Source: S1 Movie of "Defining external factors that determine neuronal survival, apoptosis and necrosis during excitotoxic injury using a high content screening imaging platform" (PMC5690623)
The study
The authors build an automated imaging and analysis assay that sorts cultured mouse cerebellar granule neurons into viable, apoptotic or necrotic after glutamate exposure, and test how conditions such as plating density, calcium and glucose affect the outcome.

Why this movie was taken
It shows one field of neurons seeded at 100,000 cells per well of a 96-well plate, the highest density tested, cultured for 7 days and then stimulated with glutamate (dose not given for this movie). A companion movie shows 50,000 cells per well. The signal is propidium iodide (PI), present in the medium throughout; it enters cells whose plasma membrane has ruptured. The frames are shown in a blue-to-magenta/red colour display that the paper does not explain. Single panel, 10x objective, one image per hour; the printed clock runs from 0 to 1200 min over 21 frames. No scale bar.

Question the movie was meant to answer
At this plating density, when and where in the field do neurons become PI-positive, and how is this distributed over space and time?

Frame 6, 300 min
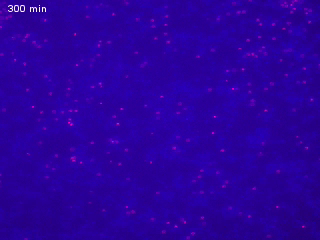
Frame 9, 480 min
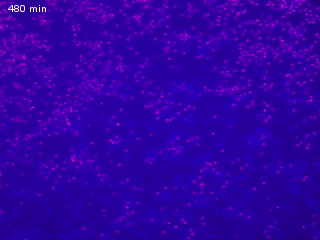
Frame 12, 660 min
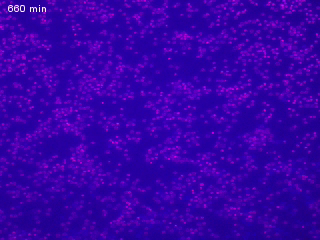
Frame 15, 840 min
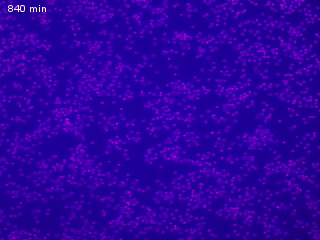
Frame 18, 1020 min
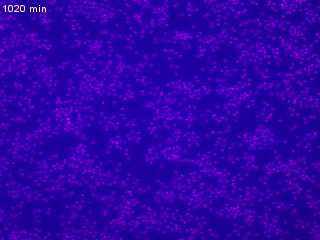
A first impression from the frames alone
A slow directional death wave whose pace resembles a propagating reaction more than glutamate diffusion or spreading depolarisation. Dense failure starts in the upper field at 360 to 420 min and reaches the lowest strip at about 720 to 840 min. If the 10x field is somewhat under a millimetre high (an assumption, as there is no scale bar), the pace is a few micrometres per minute. Spreading depolarisation moves at millimetres per minute, whereas ferroptotic death waves in other cell types move at micrometres per minute. High glutamate can also block cystine uptake and cause oxidative death hours later. Inference: a lipid-peroxidation or other regenerative wave is a candidate beside energy failure. A graded dose, oxygen supply or cell density would give an apparent wave with no propagation.

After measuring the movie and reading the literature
Neuron death sweeps a crowded field, cause unknown
In one crowded field of cerebellar neurons, death sweeps across about 0.66 mm in roughly four hours as a blurred front at about 2.5 micrometres per minute, and this movie cannot tell a self-spreading chain reaction such as ferroptosis from a slowly moving change in the cells' surroundings.

What cannot be tested comes first: this is one field in one movie, with no inhibitor, no oxygen or lipid-peroxidation signal and no view of the whole well. The cause of the wave is therefore open.

What is seen is clear. Neurons first become propidium-positive as scattered spots, then mass failure sweeps from the top of the field to the bottom. Half-final staining comes at 339 min at the top and 564 min at the bottom. With the pixel size from the Methods and the movie's squashed shape (inferred from S2 Fig), 972 timed spots give 2.4-2.7 um/min. The sparser culture, one movie and 141 timed spots, shows no direction.

The sweep is blurred. Neighbouring depths overlap so much that the transition spans about 500 um, and position explains only 28% of single-cell timing. Width and speed stay nearly constant across six bands. That argues against fixed death rates graded across the field, but fits both a travelling front and a moving gradient.

Do dying neurons kill their neighbours? Of 658 spots in the lower two-thirds, 81 died well ahead of the sweep, and their neighbours were not early. If such early deaths transmitted, all 30 simulated runs would have shown more neighbour synchrony than the data, though these runs matched speed and direction poorly. But if early deaths are a different, silent kind, 13 of 24 runs with a reach of 50-200 um look like the data; only a 30 um, contact-like reach fails. A small real neighbour correlation also remains (0.020). So the movie disfavours contact spread and does not exclude a longer-range wave. This narrows what I first concluded.

Ferroptotic trigger waves in epithelial cells move at 5.5 um/min and cross gaps of up to 120-200 um. The present speed is within about twofold, but slow exhaustion of oxygen or nutrients could advance as slowly (inference). A glutamate dose gradient is unlikely: the pulse was washed out and the authors report the pattern in unstimulated wells. They also report none in another experiment at this density, so crowding alone is not enough.

The wave itself is the authors' own finding, named in the legend and Discussion and plotted in S2 Fig. New here are a speed, a width and a weak limit on reach. The observation is real and already reported; the ferroptosis reading, about 15%, is undecided.

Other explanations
1. Self-propagating death front of any chemistry, reach about 50 um or more, that ignores the scattered early deaths: about 35%, of which ferroptotic/ROS about 15%. FOR: constant speed and width; 13 of 24 such simulated runs at 50-200 um fit; RPE ferroptotic waves run at 5.5 um/min and cross gaps of up to 120-200 um. AGAINST: needs early deaths to be silent (plausible if they are apoptotic, untested); front about 500 um wide; speed about half; no chemistry measured.

2. Contagion reaching only about 30 um (contact-like): about 3%. 0 of 12 runs fit.

3. Exogenous glutamate gradient: about 4%. Short pulse, washout and Mg2+ block; the authors report the pattern in control wells (no data shown). Diffusion over 660 um takes about 10 min (inference).

4. Spreading depolarisation as the front itself: about 1%; mm/min by established knowledge.

5. Fixed death rates graded over space from time zero: disfavoured. The midpoint rises 1.6-fold but the logistic scale does not grow.

6. Density gradient within the field: final PI area r = -0.07 with depth; density vs residual onset rho = -0.08, p = 0.02, weak but in the direction of denser dying earlier. Not the main driver; whole-well density untested.

7. Focus, illumination or drift artefact: about 1%.

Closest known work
Nearest: PMC5690623 (source, opened): the same wave in the same movie. Left as new: speed, front width, and the weak limit on reach, all from one field.

PMC11639682 (opened, passages): ferroptotic ROS trigger waves in erastin-treated RPE cells, 5.5 um/min over 5 mm or more, stopped by ferrostatin-1. Same: slow, near-constant speed. Differs: cell type, known trigger, inhibitor test, long path.

PMC11947162 (opened, passages): contact-dependent ferroptosis between HeLa neighbours about one cell apart. Differs: contact-like 30 um reach fitted poorly here.

PMC5030638 (opened, passages): TTX-sensitive spread of toxicity between hippocampal chambers; 24 h endpoint, no front speed.

PMC13503882 (keyword read): perspective on ferroptotic propagation; my neuron-related search words hit only its reference list. Titles and openings only: PMC13440254, PMC12838113, PMC7313265.

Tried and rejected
My earlier claim that the data speak against contagion up to 80 um is withdrawn: it held only when scattered early deaths were allowed to transmit; with silent early deaths, reach of 50 um or more fits. Phase correlation missed the frame 1-2 jump. Density as driver: weak. First contagion simulations were too fast. One script failed after giving the control-movie result, rerun in a check. Searches for neuronal death waves found only the source paper.

